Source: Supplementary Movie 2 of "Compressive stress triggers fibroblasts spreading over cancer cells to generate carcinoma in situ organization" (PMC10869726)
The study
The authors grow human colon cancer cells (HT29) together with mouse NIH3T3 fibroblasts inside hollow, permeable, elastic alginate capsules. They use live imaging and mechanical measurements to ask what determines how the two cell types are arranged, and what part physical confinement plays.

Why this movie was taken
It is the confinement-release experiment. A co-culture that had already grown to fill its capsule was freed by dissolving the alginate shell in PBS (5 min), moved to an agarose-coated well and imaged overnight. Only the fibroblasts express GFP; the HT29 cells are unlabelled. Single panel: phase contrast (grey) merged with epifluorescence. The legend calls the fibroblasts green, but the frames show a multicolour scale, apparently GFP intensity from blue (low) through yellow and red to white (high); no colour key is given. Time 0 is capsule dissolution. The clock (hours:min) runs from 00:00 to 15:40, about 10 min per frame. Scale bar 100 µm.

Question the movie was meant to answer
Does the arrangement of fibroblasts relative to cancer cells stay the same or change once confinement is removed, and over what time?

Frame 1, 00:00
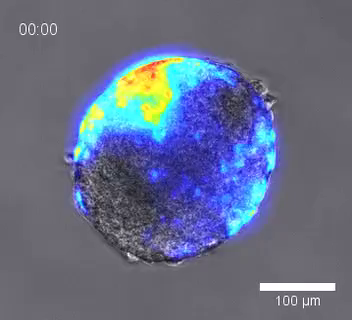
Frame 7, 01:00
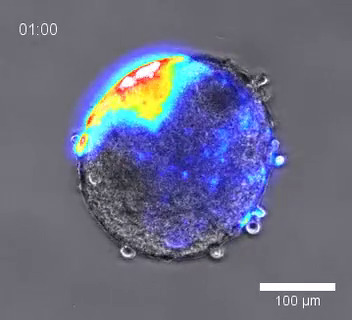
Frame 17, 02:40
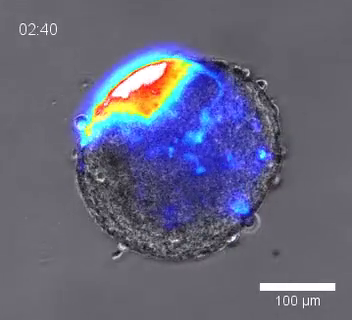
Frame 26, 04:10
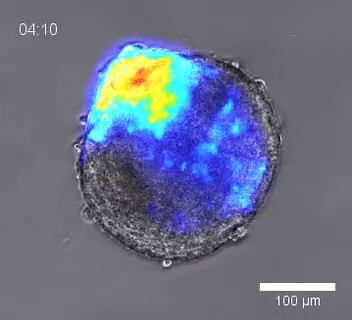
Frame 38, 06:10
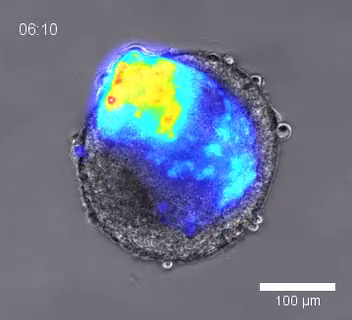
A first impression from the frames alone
Peripheral fibroblasts dewet the surface after release and gather into one off-centre, partly engulfed mass. Seen: a thick cap plus patchy layers along the periphery become one continuous domain by about 08:10, then a compact, rounded mass still bulging at one pole at 15:40. Known: differential adhesion and tension can give full engulfment, partial engulfment or separation. Inference: the spread layer was probably held by the wall or compressive stress. Without it, fibroblast cohesion and contractility win, but interfacial tensions may favour a Janus-like state over a centred core. The change is opposite in direction to that noted in companion encapsulated movies.

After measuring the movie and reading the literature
Freed fibroblast coat shrinks back into one lump
In the one released ball of cancer cells and fibroblasts that was filmed, the fibroblasts that had spread over it drew together within about 7-9 hours into one off-centre lump, a result the paper itself reports and calls dewetting.

When a tissue ball is freed from its capsule, does a fibroblast coat stay or retreat? In the single released aggregate filmed, it retreats. What is missing should be said first: there is no PBS-treated ball still in its capsule, no depth section, and no drug after release, so cause and three-dimensional shape are untested.

What is seen is clear. At release a thick upper-left cap and patches on both flanks cover 0.59 of the outline. Cover falls to 0.15 at nine hours and ends at 0.22. The patches form one connected domain by about 07:20, which then rounds: solidity 0.75 to 0.96, aspect ratio 2.3 to 1.3. It finishes well off centre, at 0.59 of the radius.

Is this only a turning ball? The cap's two ends move towards each other until frame 45, whereas in-plane rotation would carry both the same way. Separate patches also merge. But some results cut the other way. The projected bright area nearly doubled between frames 13 and 45 before shrinking, rim cover partly recovered late, and the remaining contact shifted by about 30 degrees near frame 50. Tilt towards the viewer may therefore contribute. Some fluorescent cells are shed in the first hour.

Encapsulated aggregates go the other way in 2 of 2 scorable movies: 0.31 to 0.65 in Movie 1 and 0.41 to 0.62 in Movie 3. They differ in age and treatment, so they are comparisons, not matched controls. Movie 4 could not be scored.

Retraction of a cohesive tissue is the best reading. Fibroblast aggregates have about three times the surface tension of HT29 when free. Whether tension drives the retreat is less certain: the authors state that differential tension cannot simply explain the arrangement, and a later survey finds that tension alone does not predict where CAFs sit. The reader's partly engulfed end state is unproven, because a surface cap tilted 20 degrees predicts nearly the same rim and area as the last frame. Against pre-spreading aggregates, a comparable measure shows no deeper embedding at the end.

The source paper already reports the event. It says fibroblasts regroup within 10 h into a cluster attached to the cancer spheroid, resembling dewetting, and shows the series in Fig. 1g; its supplement models the Janus state. What remains is a narrow question: is the mass at nine hours truly buried beneath HT29 cells? Light-sheet imaging of several released aggregates would answer it. The observation is real, but it is the paper's own.

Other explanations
1. Rotation or tilt of an already compact mass: about 5% as whole account, about 35% as something that alters apparent embedding. Against: separate patches merge; the cap's two ends move in opposite directions to frame 45, whereas in-plane rotation moves both the same way. For: out-of-plane tilt is unmeasured; area rises during frames 13-45; rim contact shifts about 30 degrees at frames 49-53; a left satellite turned 177.5 -> 191.6 -> 186.6 degrees; patch matching was weak early and the 5-degree control matched only at 0.56.
2. Focus or display scaling: about 5% as whole account, probable contributor to brightness swings at frames 6-22. Against: rim cover falls through those swings.
3. Shedding of rim fibroblasts: about 25% as contributor to the first hour, under 5% overall. For: fluorescent blebbing cells at the right rim at 00:50-01:30, where rim cover drops fastest. Against: summed level later little changed.
4. HT29 cells actively covering the fibroblasts: about 20% as contributor. For: an unlabelled band between mass and right outline from about 07:00. Against: HT29 unlabelled, no depth section.
5. PBS, calcium loss or handling instead of loss of confinement: about 15%. No matched control found; 5 min exposure against hours of change argues weakly against (inference).

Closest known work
Nearest: PMC10869726 (source, opened): same movie, same observation, same word 'dewetting', same tension argument. Left as new: nothing about the event; only the untested wording that the end state is partly engulfed, where the paper says identical to the initial stage.
PMC13684131 (opened, passages; cites the source paper): CAFs have the highest surface tension; epithelial-like tumours favour a CAF core; hPAF added later forms adjacent dumbbells; tension alone does not predict position across 16 conditions. Differs: no capsule and no release in the passages read; mostly end states.
PMC3925315, PMC7788919, PMC10520685 (not opened, abstracts only): cell sorting by adhesion or tension, other cell types.
The paper's refs 21 and 22 on dewetting of cell monolayers on solid surfaces were not opened.

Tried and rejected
- Automatic masks of Movie 1 caught the capsule wall; replaced by hand-fitted circles.
- Movie 4 rim measure saturated and was discarded.
- A narrow outer band suggested a final state far less exposed than Movie 1's start; with a comparable ring the difference vanished, so deeper final embedding was dropped.
- Patch tracking for rotation: weak early matches, and the 5-degree control matched only at 0.56; replaced by the cap-edge test, which excludes in-plane rotation as the whole cause but not out-of-plane tilt.
- Pole bump as contact angle: outline includes halo and loose cells.
- Conserved fluorescence as proof of no cell loss: rejected, scale clipped and non-linear.
- Searches found no paper closer than the source.

